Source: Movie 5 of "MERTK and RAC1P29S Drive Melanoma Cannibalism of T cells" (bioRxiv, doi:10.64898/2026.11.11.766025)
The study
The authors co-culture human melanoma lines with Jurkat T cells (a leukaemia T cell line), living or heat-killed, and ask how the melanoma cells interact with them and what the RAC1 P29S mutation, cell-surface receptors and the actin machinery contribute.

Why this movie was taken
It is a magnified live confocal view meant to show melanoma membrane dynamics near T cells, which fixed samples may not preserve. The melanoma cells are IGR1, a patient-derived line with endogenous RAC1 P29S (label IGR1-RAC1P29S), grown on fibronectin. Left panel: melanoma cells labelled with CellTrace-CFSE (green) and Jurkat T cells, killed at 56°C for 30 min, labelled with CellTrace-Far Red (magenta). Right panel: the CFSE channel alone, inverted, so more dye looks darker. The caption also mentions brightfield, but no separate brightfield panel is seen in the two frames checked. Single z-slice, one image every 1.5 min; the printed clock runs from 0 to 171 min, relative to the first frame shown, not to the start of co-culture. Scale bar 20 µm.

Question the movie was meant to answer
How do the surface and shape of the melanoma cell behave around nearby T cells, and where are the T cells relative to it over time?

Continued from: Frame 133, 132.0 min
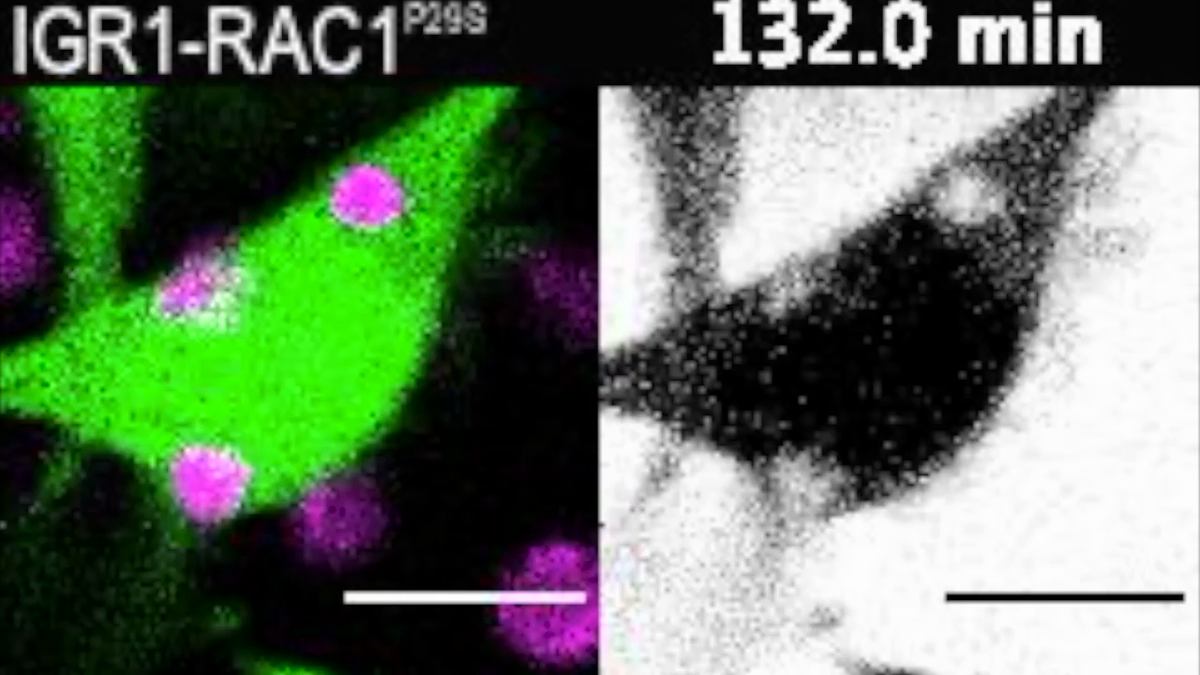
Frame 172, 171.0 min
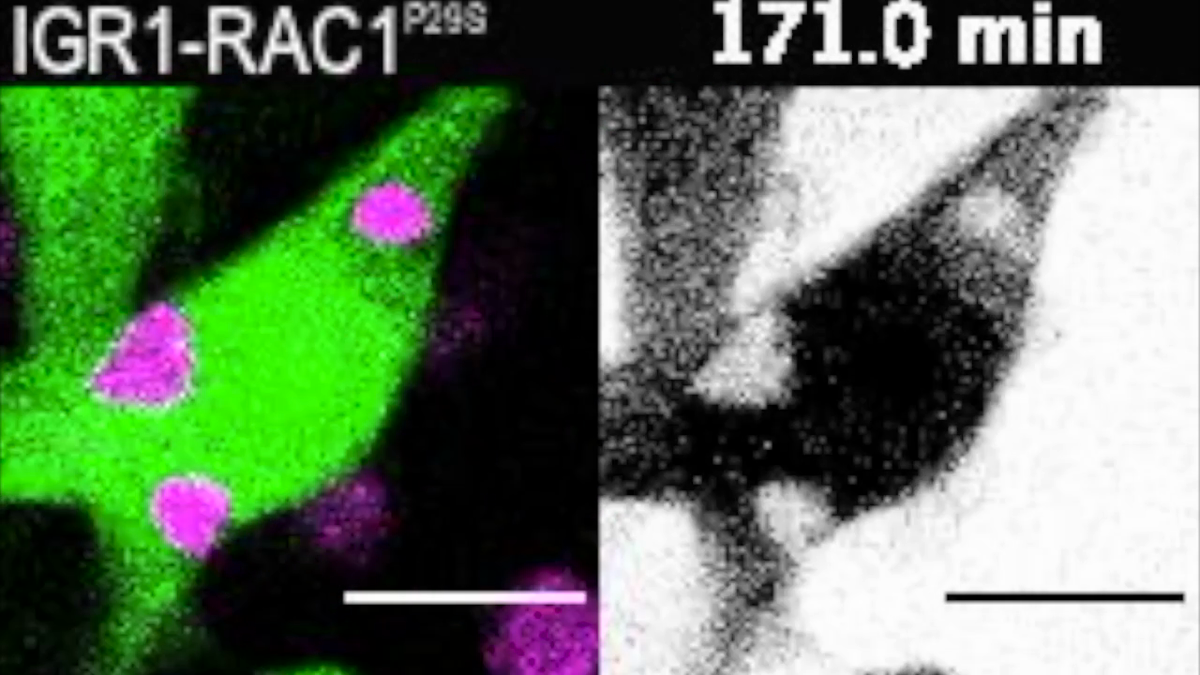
The melanoma cell keeps throwing sheets over a free Jurkat cell before its front calms, and it ends holding three dead Jurkat bodies. From 135 to 141 min CFSE-poor flaps up to 8–10 µm long overlap that cell, then shrink; the front is mostly smooth from about 148 min apart from a fringe near 153 min. The Jurkat cell fades from the slice by about 147 min and only faint signal returns, so no capture is shown. Contact and ruffling together were not enough here, perhaps because the sheets did not close around it.

The cell engulfed at the flank returns as a strong Far Red body about 8 µm across in a CFSE-poor cavity by 150 min, close to its size when free. From 153 min it turns angular, ending as a wedge whose tip points to the gap beside the neighbouring process. A dead cell cannot reshape itself, so surrounding melanoma cytoplasm probably squeezes it, although a changing slice could add to this. CFSE is thin or missing at the tip, so sealing there is uncertain.

The original Jurkat cell stays at the body's edge with a thin CFSE rim even on its free side, supporting enclosure in this slice. Beside it the lower arm refills with CFSE from about 138 min and is clear by 150 min; spreading or a focus shift could explain this. The arm's Jurkat body remains ringed by CFSE.

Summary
A melanoma cell keeps remodelling its edge and engulfs a dead Jurkat cell that cannot enter by itself. Branched actin downstream of RAC1 probably drives both, though actin and RAC1 are not imaged. At 0 min one Jurkat cell already lies in a CFSE-excluding cavity. From 1.5 to 19.5 min one corner repeatedly extends and withdraws sheets. At 30–31.5 min the opposite flank sends sheets toward a second Jurkat cell and withdraws them. It tries again at 39–40.5 min; at 42.0 min a thin CFSE ring surrounds the cell, which is drawn about 5 µm inward by 45.0 min and lies in a rimmed cavity by 46.5 min. As this happens the body rounds and the lower arm fades, to be clear again only by 150 min. By 60–64.5 min a third body occupies a cavity in the upper arm. Ruffling near another free Jurkat cell gives way to lasting spread by 132 min, sends further flaps over that cell until about 141 min, then quietens. At 171 min three bodies are held.

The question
The melanoma surface is restless near T cells: it ruffles, spreads, reshapes its arms and, once in view, forms a phagocytic cup that wraps a dead Jurkat cell and takes it in within about 5 min. One Jurkat cell is held throughout (0–171 min), the second is engulfed at 42–46.5 min, and a third is ringed by CFSE in the arm (clearest at 109.5 min), its entry unseen. Other Jurkat cells are not seen captured, even beside the active front. The movie answers the question well in its slice, but one slice cannot prove closure above and below, and CFSE does not mark membrane. This movie has no comparison cell. In the companion movies, bright Jurkat bodies gather in P29S cells while the wild-type field keeps spindle-shaped cells with T cells mostly beside them, which fits a P29S effect; what triggers each ruffle remains unknown.

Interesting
1. Ruffling alone does not predict capture. Sheets at the flank failed at 30–31.5 min and succeeded about 10 min later on the same cell, while the most active corner repeatedly covered another cell without holding it. Success came when sheets met around the target, so local adhesion or target geometry may decide; confidence is moderate. Imaging volumes with membrane and F-actin markers, with receptors blocked, would test this.

2. The cup closes quickly although P29S resists switching off by a GTPase-activating protein (PMC12702776), and Rac and Cdc42 inactivation is needed to finish taking in large particles in other phagocytes (PMC4634337). Wild-type RAC1, if also present, or the Jurkat cell's softness might allow it; confidence is low. A RAC activity sensor in P29S and wild-type cells would show whether activity falls at closure.

3. The engulfed flank cell looks smaller at 48–80 min, yet is about 8 µm again by 150 min and brighter than when free, so lasting shrinkage is not shown. From 153 min it becomes a wedge, probably squeezed by melanoma cytoplasm. Deformation is fairly secure, its cause is not. Volume imaging, a pH-sensitive dye and myosin inhibition could separate slice changes, digestion and force.

